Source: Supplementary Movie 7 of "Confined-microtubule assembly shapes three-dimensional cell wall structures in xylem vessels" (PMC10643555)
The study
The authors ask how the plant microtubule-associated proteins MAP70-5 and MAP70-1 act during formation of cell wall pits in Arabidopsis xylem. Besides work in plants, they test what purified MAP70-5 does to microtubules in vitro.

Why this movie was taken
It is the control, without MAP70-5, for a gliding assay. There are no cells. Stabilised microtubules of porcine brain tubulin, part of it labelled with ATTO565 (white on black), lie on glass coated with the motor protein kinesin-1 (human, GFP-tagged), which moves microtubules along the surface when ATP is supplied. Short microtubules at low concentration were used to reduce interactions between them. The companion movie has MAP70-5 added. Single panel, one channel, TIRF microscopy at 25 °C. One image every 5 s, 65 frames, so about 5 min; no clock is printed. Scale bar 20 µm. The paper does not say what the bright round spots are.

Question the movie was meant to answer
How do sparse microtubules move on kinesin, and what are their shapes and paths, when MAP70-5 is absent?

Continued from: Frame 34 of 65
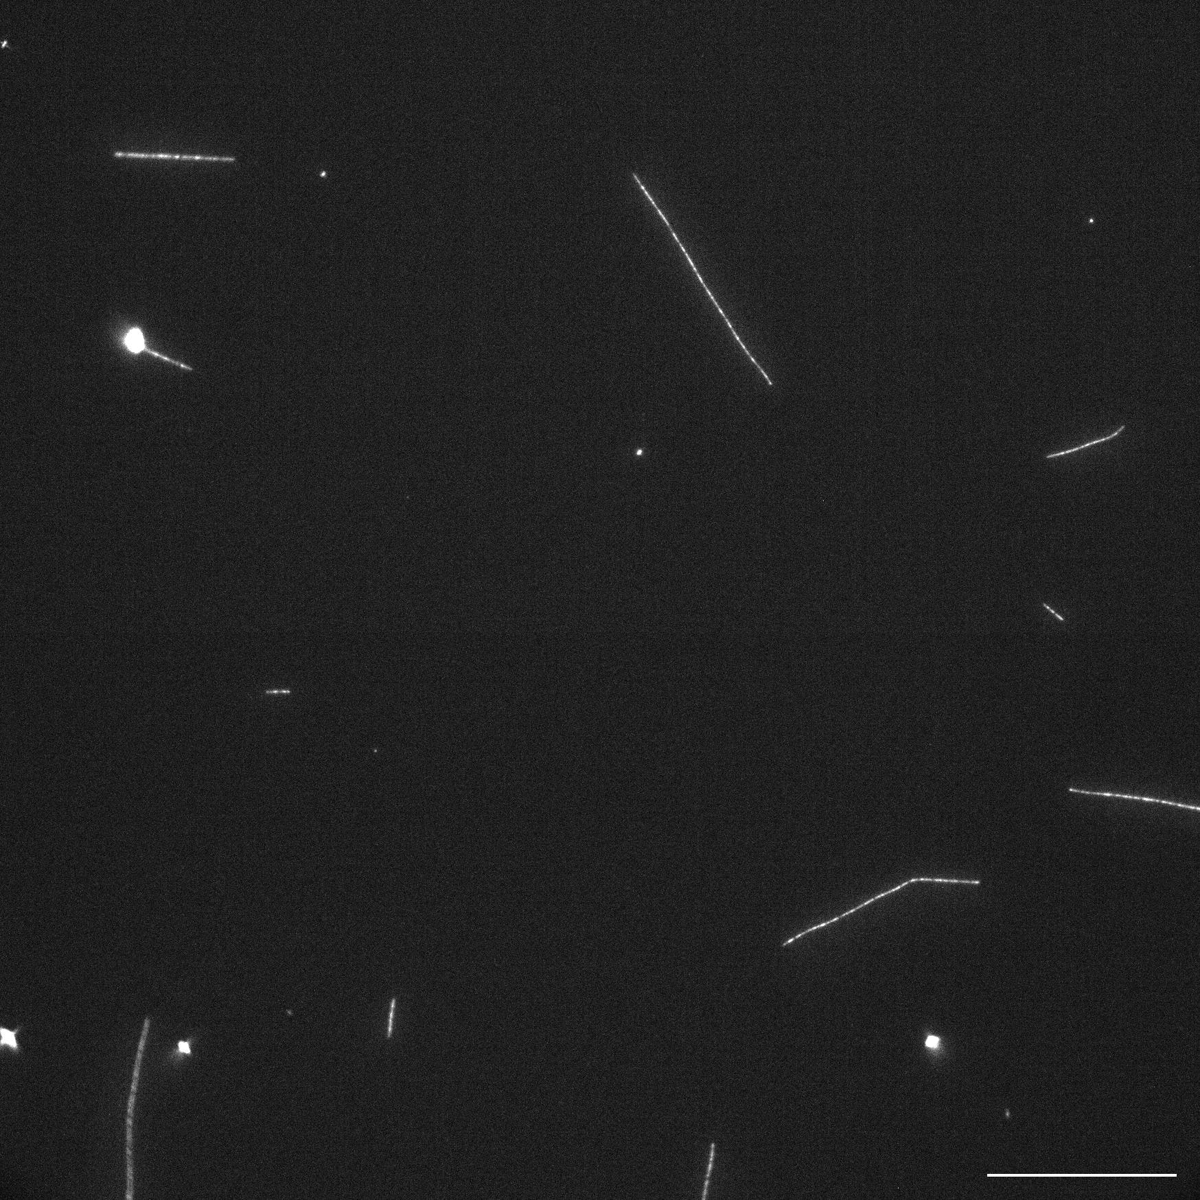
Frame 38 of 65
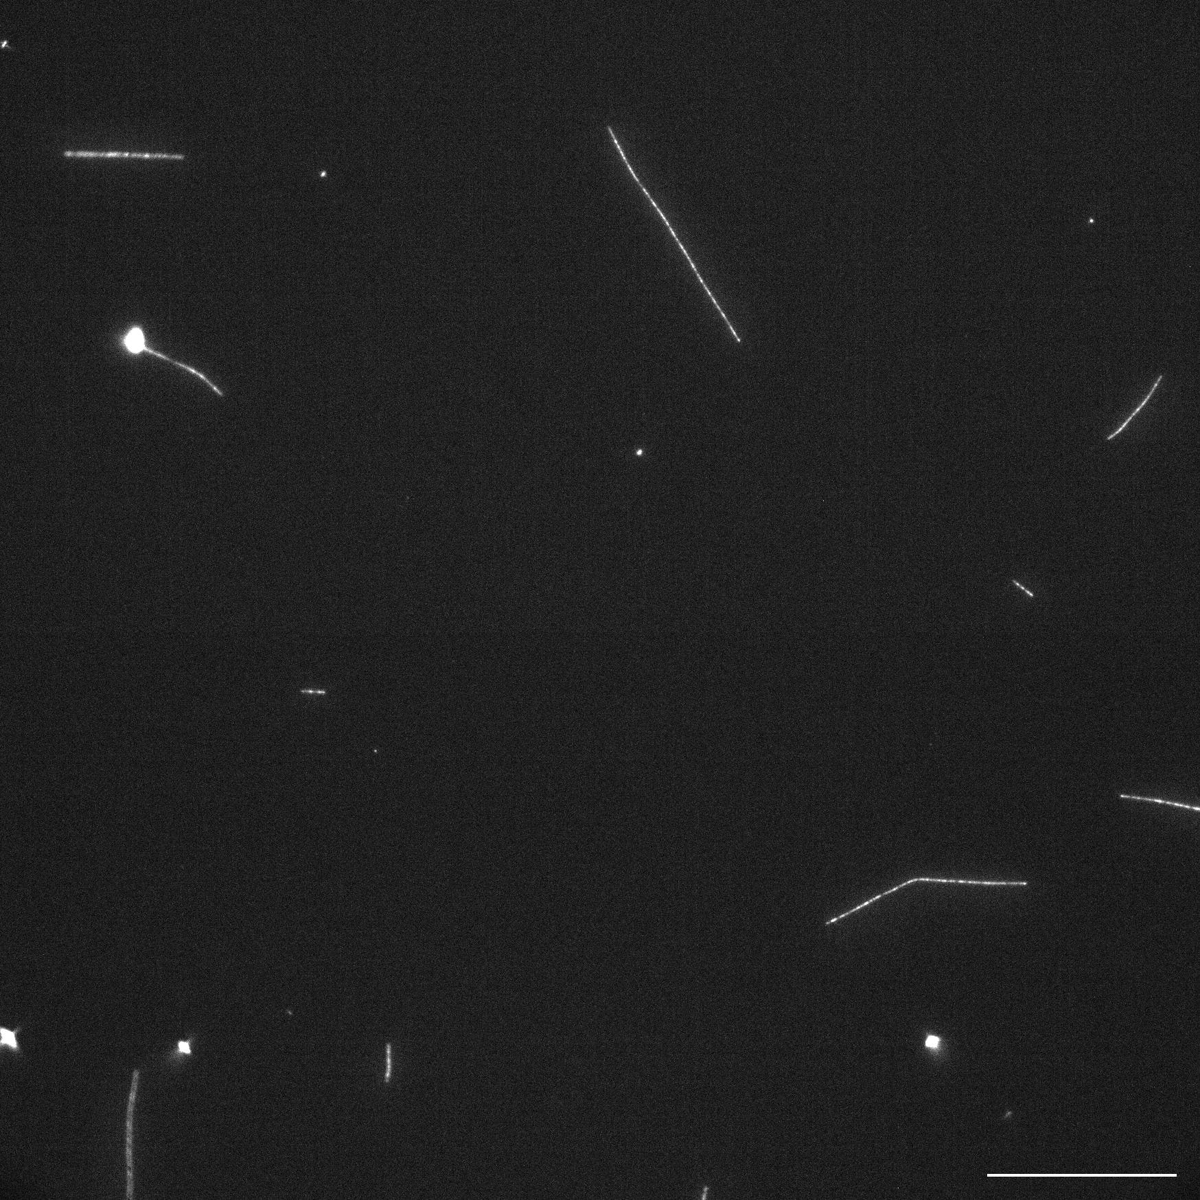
Kinesin-1 keeps drawing out the microtubule once stuck beside the large spot. Its free end advances about 4 µm (roughly 0.2 µm/s, slower than most) while the other end stays hidden. Together with the previous release, about 5.5 µm has emerged, more than the spot's bright core is wide. The hidden part was therefore perhaps folded within an aggregate or lifted above the TIRF layer. A dim stretch that slides out of the glare keeps its place on the filament, about 6 µm behind the tip, so it is probably sparsely labelled lattice rather than a part still raised. The front also turns by about 20°, so motors are now steering a longer free segment.

The short microtubule on the right threads its whole shaft through its new turn of roughly 30° at 0.34 µm/s. It is briefly S-shaped, then nearly straight once its tail clears. The formerly buckled microtubule slides at 0.25 µm/s through a bend still fixed on the glass, further evidence against a lattice defect. Both fragments average about 0.2 µm/s; the right-hand one varies between roughly 0.13 and 0.3, consistent with intermittent motor engagement. No filaments meet.

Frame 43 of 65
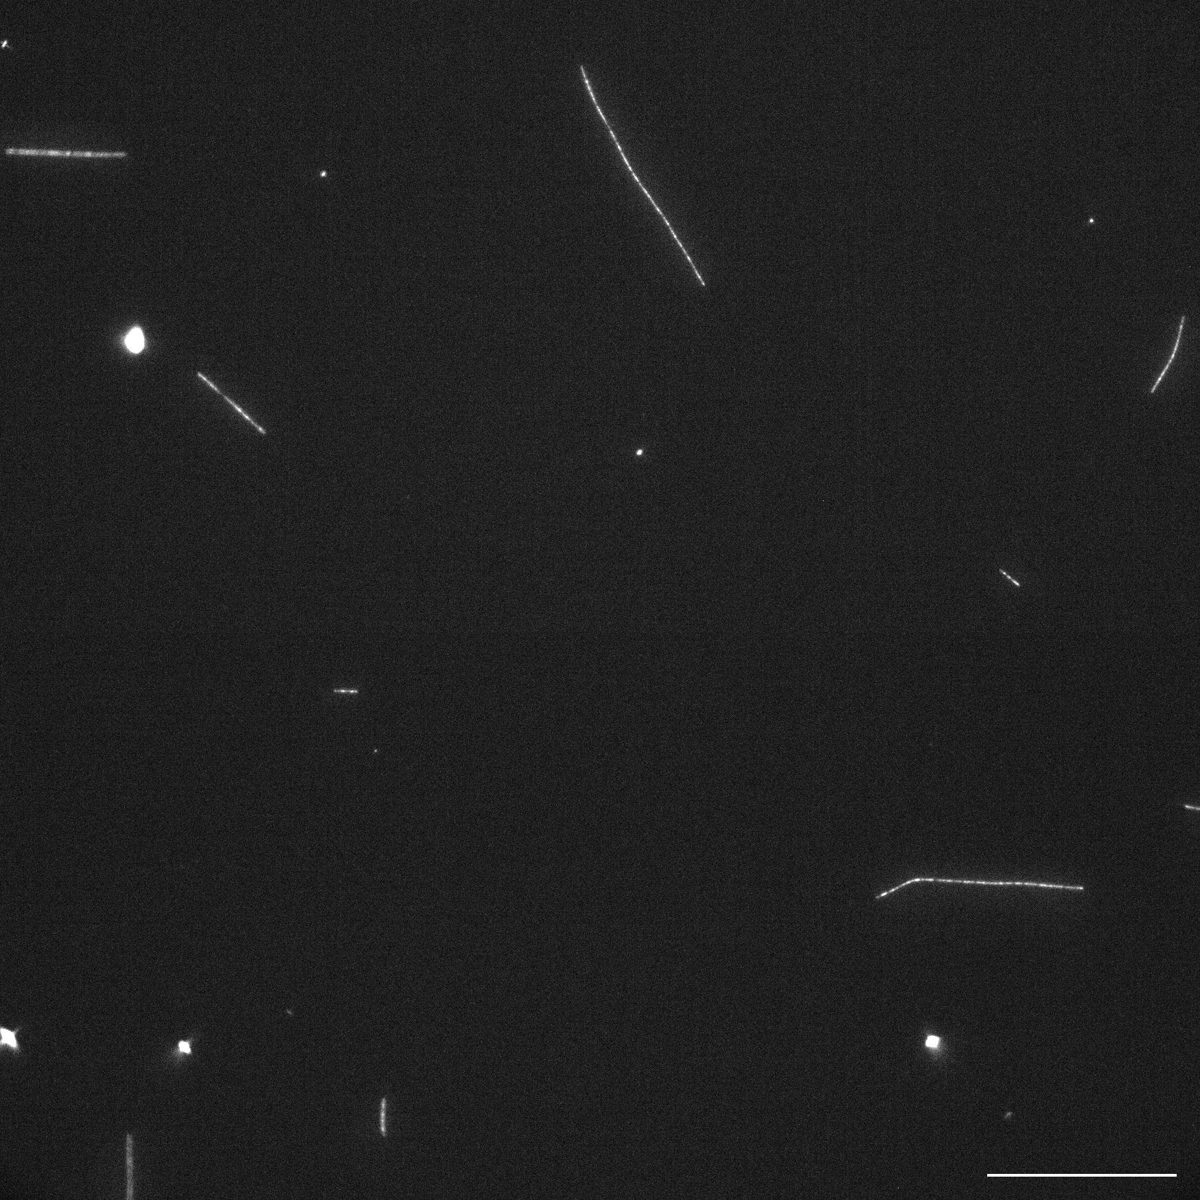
Kinesin-1 has freed the microtubule held at the large bright spot. Its tail clears the glare within the first 5 s, and the filament then glides intact at about 0.25 µm/s, up from roughly 0.2, consistent with losing a drag at the spot. It is about 9.5 µm long, so I was wrong to call it short: much of it had been hidden. It threads through its bend and ends almost straight, so being held left no lasting fold.

The formerly buckled microtubule moves at 0.24 µm/s; its bend still holds its place on the glass, now only about 4.5 µm ahead of the tail. The longest microtubule and the short one at right curve gently with sharp tips, untouched by others.

Most filaments longer than 4 µm now make 0.23–0.28 µm/s, below the early 0.35. ATP depletion or motor damage could cause this mild slowing. The fragments fall to about 0.14 and 0.08 µm/s, consistent with few working motors beneath them.

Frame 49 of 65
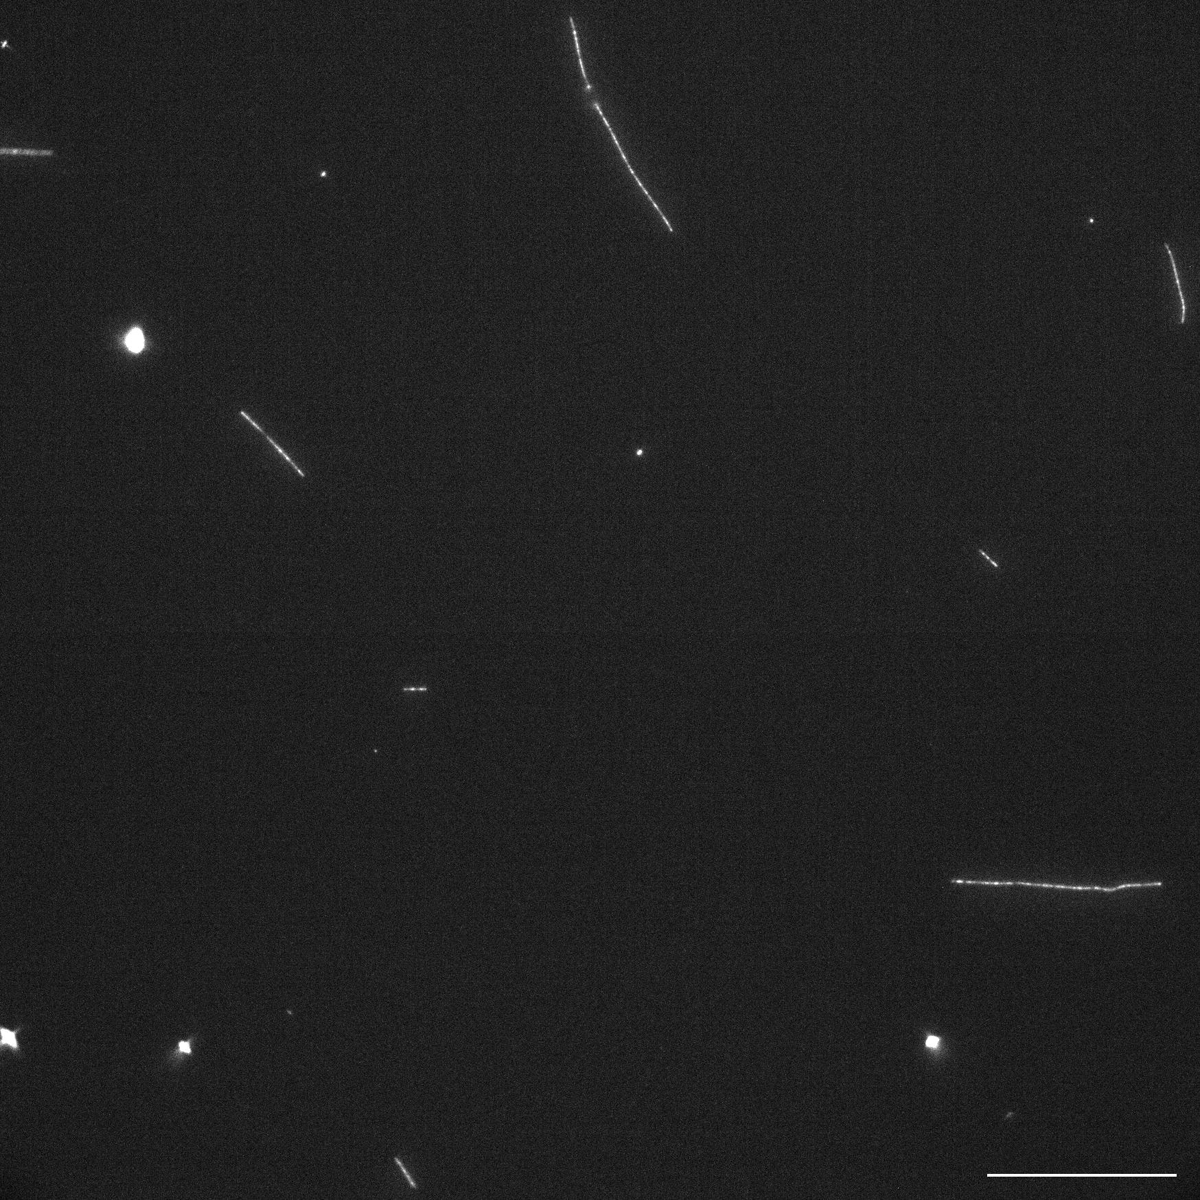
Kinesin-1 is now buckling the longest microtubule. Its leading tip slows from about 0.23 to 0.1 µm/s while its tail continues near 0.2. A small disturbance appears about 8 µm behind the tip and grows into a dim gap joining two sharp segments. A break would not shorten the path between the ends, yet it falls by about 1 µm, so slack has more likely arched upward out of the TIRF layer. Rear motors are probably pushing lattice against a local snag or weakly driven front; no other filament touches it.

The formerly buckled microtubule straightens its rear as the tail clears its old bend, but its front turns slightly and a small kink sharpens there in the last 5 s. It keeps about 0.28 µm/s, with no measurable slack. Two short microtubules turn by roughly 35° on open glass.

The left fragment recovers to about 0.25 µm/s, while the right stays near 0.1, supporting intermittent motor engagement over a permanent size limit.

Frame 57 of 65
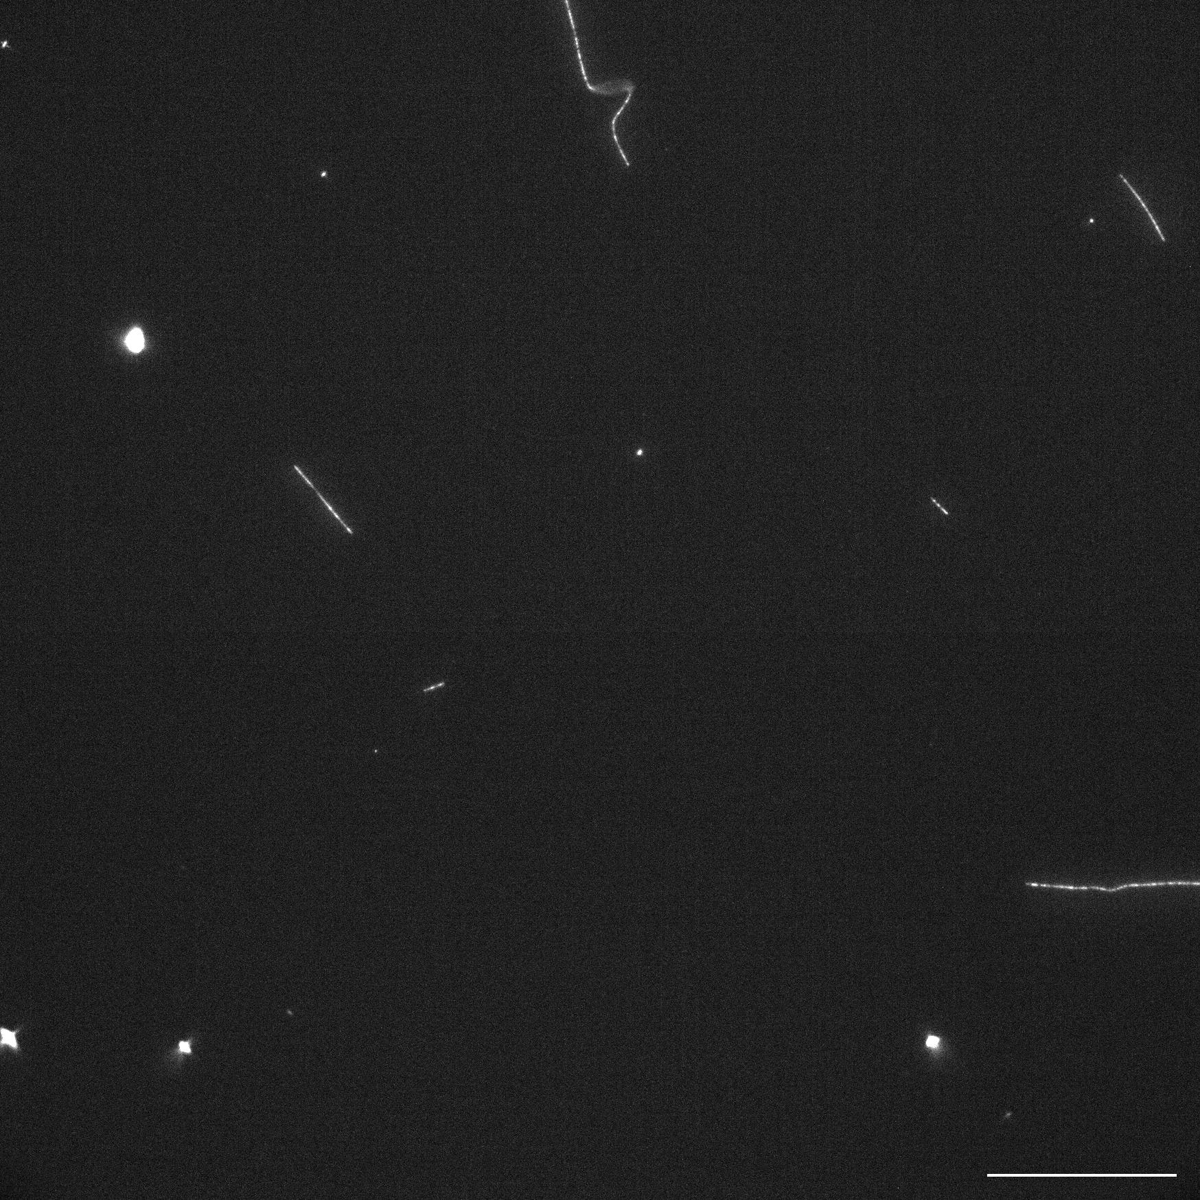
Kinesin-1 is folding the longest microtubule into a sideways loop. Its tail still advances at about 0.21 µm/s along its old track, but the shaft ahead swings out and bends into an S about 5 µm wide. The blurred stretch linking the two sharp parts shows it is continuous, supporting an arch lifted off the glass rather than a break. The front corner stays fixed while the front threads onward: though its tip leaves view, its speckled label pattern slides away from the corner at only about 0.13 µm/s. About 3.5 µm of slack therefore enters the loop. Rear motors probably push against resistance at the corner, or the front is poorly driven.

The formerly buckled microtubule slides through its small kink, which keeps its place on the glass, as if held by motors or an obstacle. The upper-right filament curves and straightens behind.

The fragments have swapped: the right one recovers to about 0.3 µm/s, then drops to 0.1, while the left manages only 0.05, swings one way, then the other, and ends turned roughly 20°, perhaps pivoting on one or two motors. Longer filaments now make 0.20–0.22 µm/s, so the shared slowing continues, consistent with ATP depletion or motor damage.

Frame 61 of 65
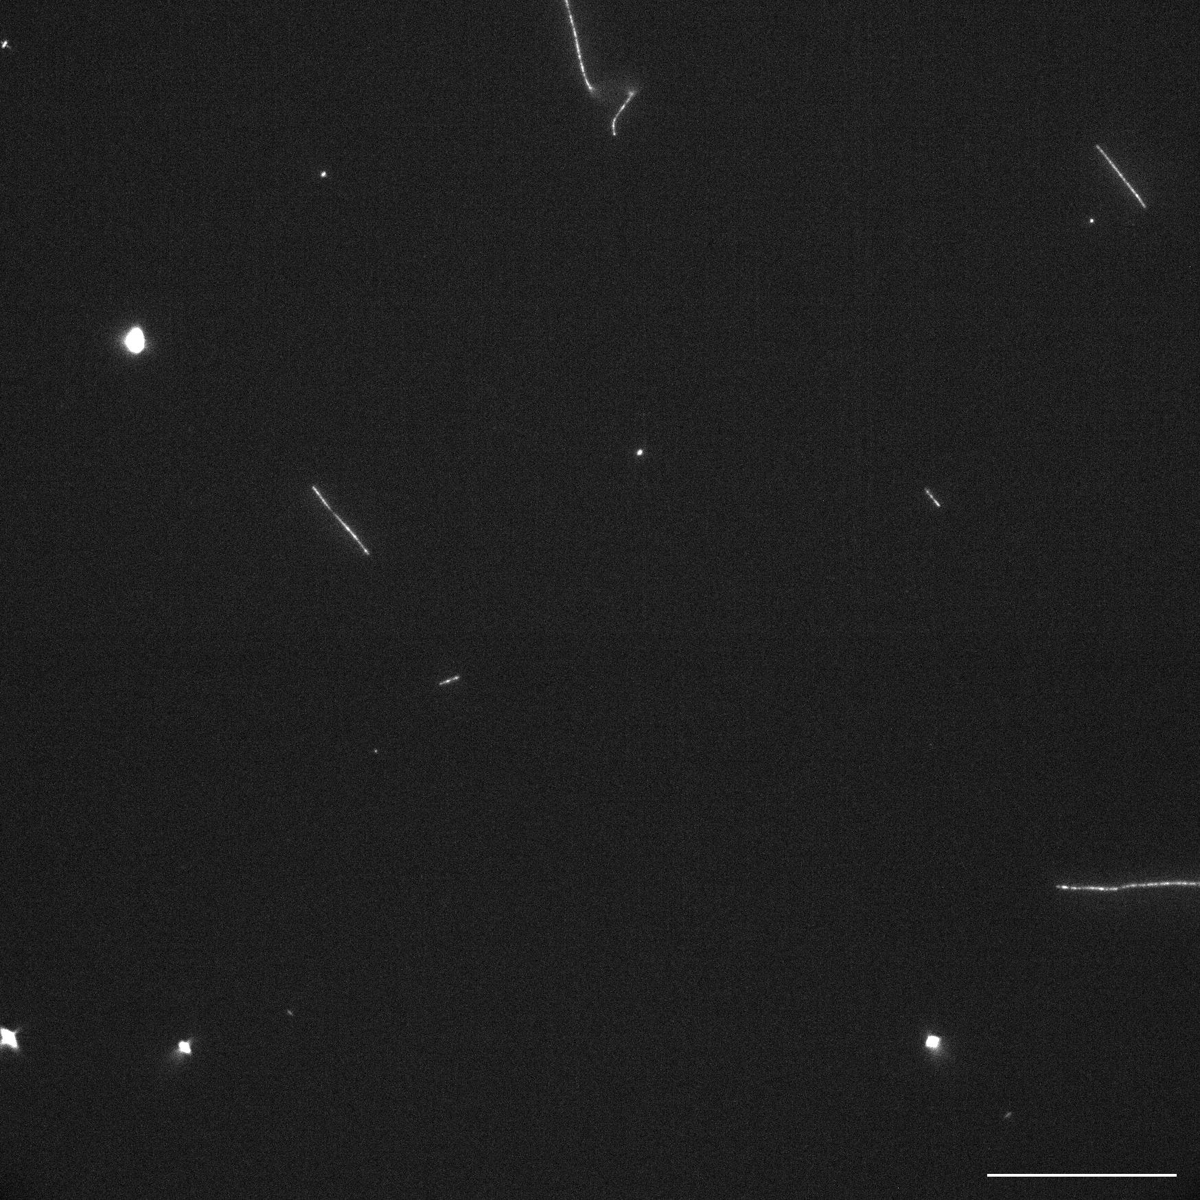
Kinesin-1 is still feeding the longest microtubule's rear into its loop. The tail advances about 3.4 µm (0.17 µm/s) through its bend, shortening the sharp rear segment, while both corners stay nearly fixed. The stretch linking them fades almost to nothing within 5 s, leaving a faint glow at each end, but it has not broken. The front's speckled label pattern keeps sliding forward at about 0.12 µm/s while fresh lattice keeps appearing at the unmoving front corner; a severed end would have moved off with it. The link has therefore arched above the TIRF layer, hiding roughly 5 µm of lattice, and slack still builds because the rear outruns the front.

The right fragment shows why so short a filament moves intermittently. It creeps at 0.11 µm/s for 10 s, then its tail stops while its leading end fans out and sharpens again with little net turn. Probably only a motor or two near the rear held it, without propelling it, until another caught the front.

The formerly buckled microtubule's kink softens as its tail approaches. Shared slowing continues unevenly: the left filament falls to 0.14 µm/s while the upper-right one, now straight, keeps about 0.2, so local motor differences probably add to any ATP loss.

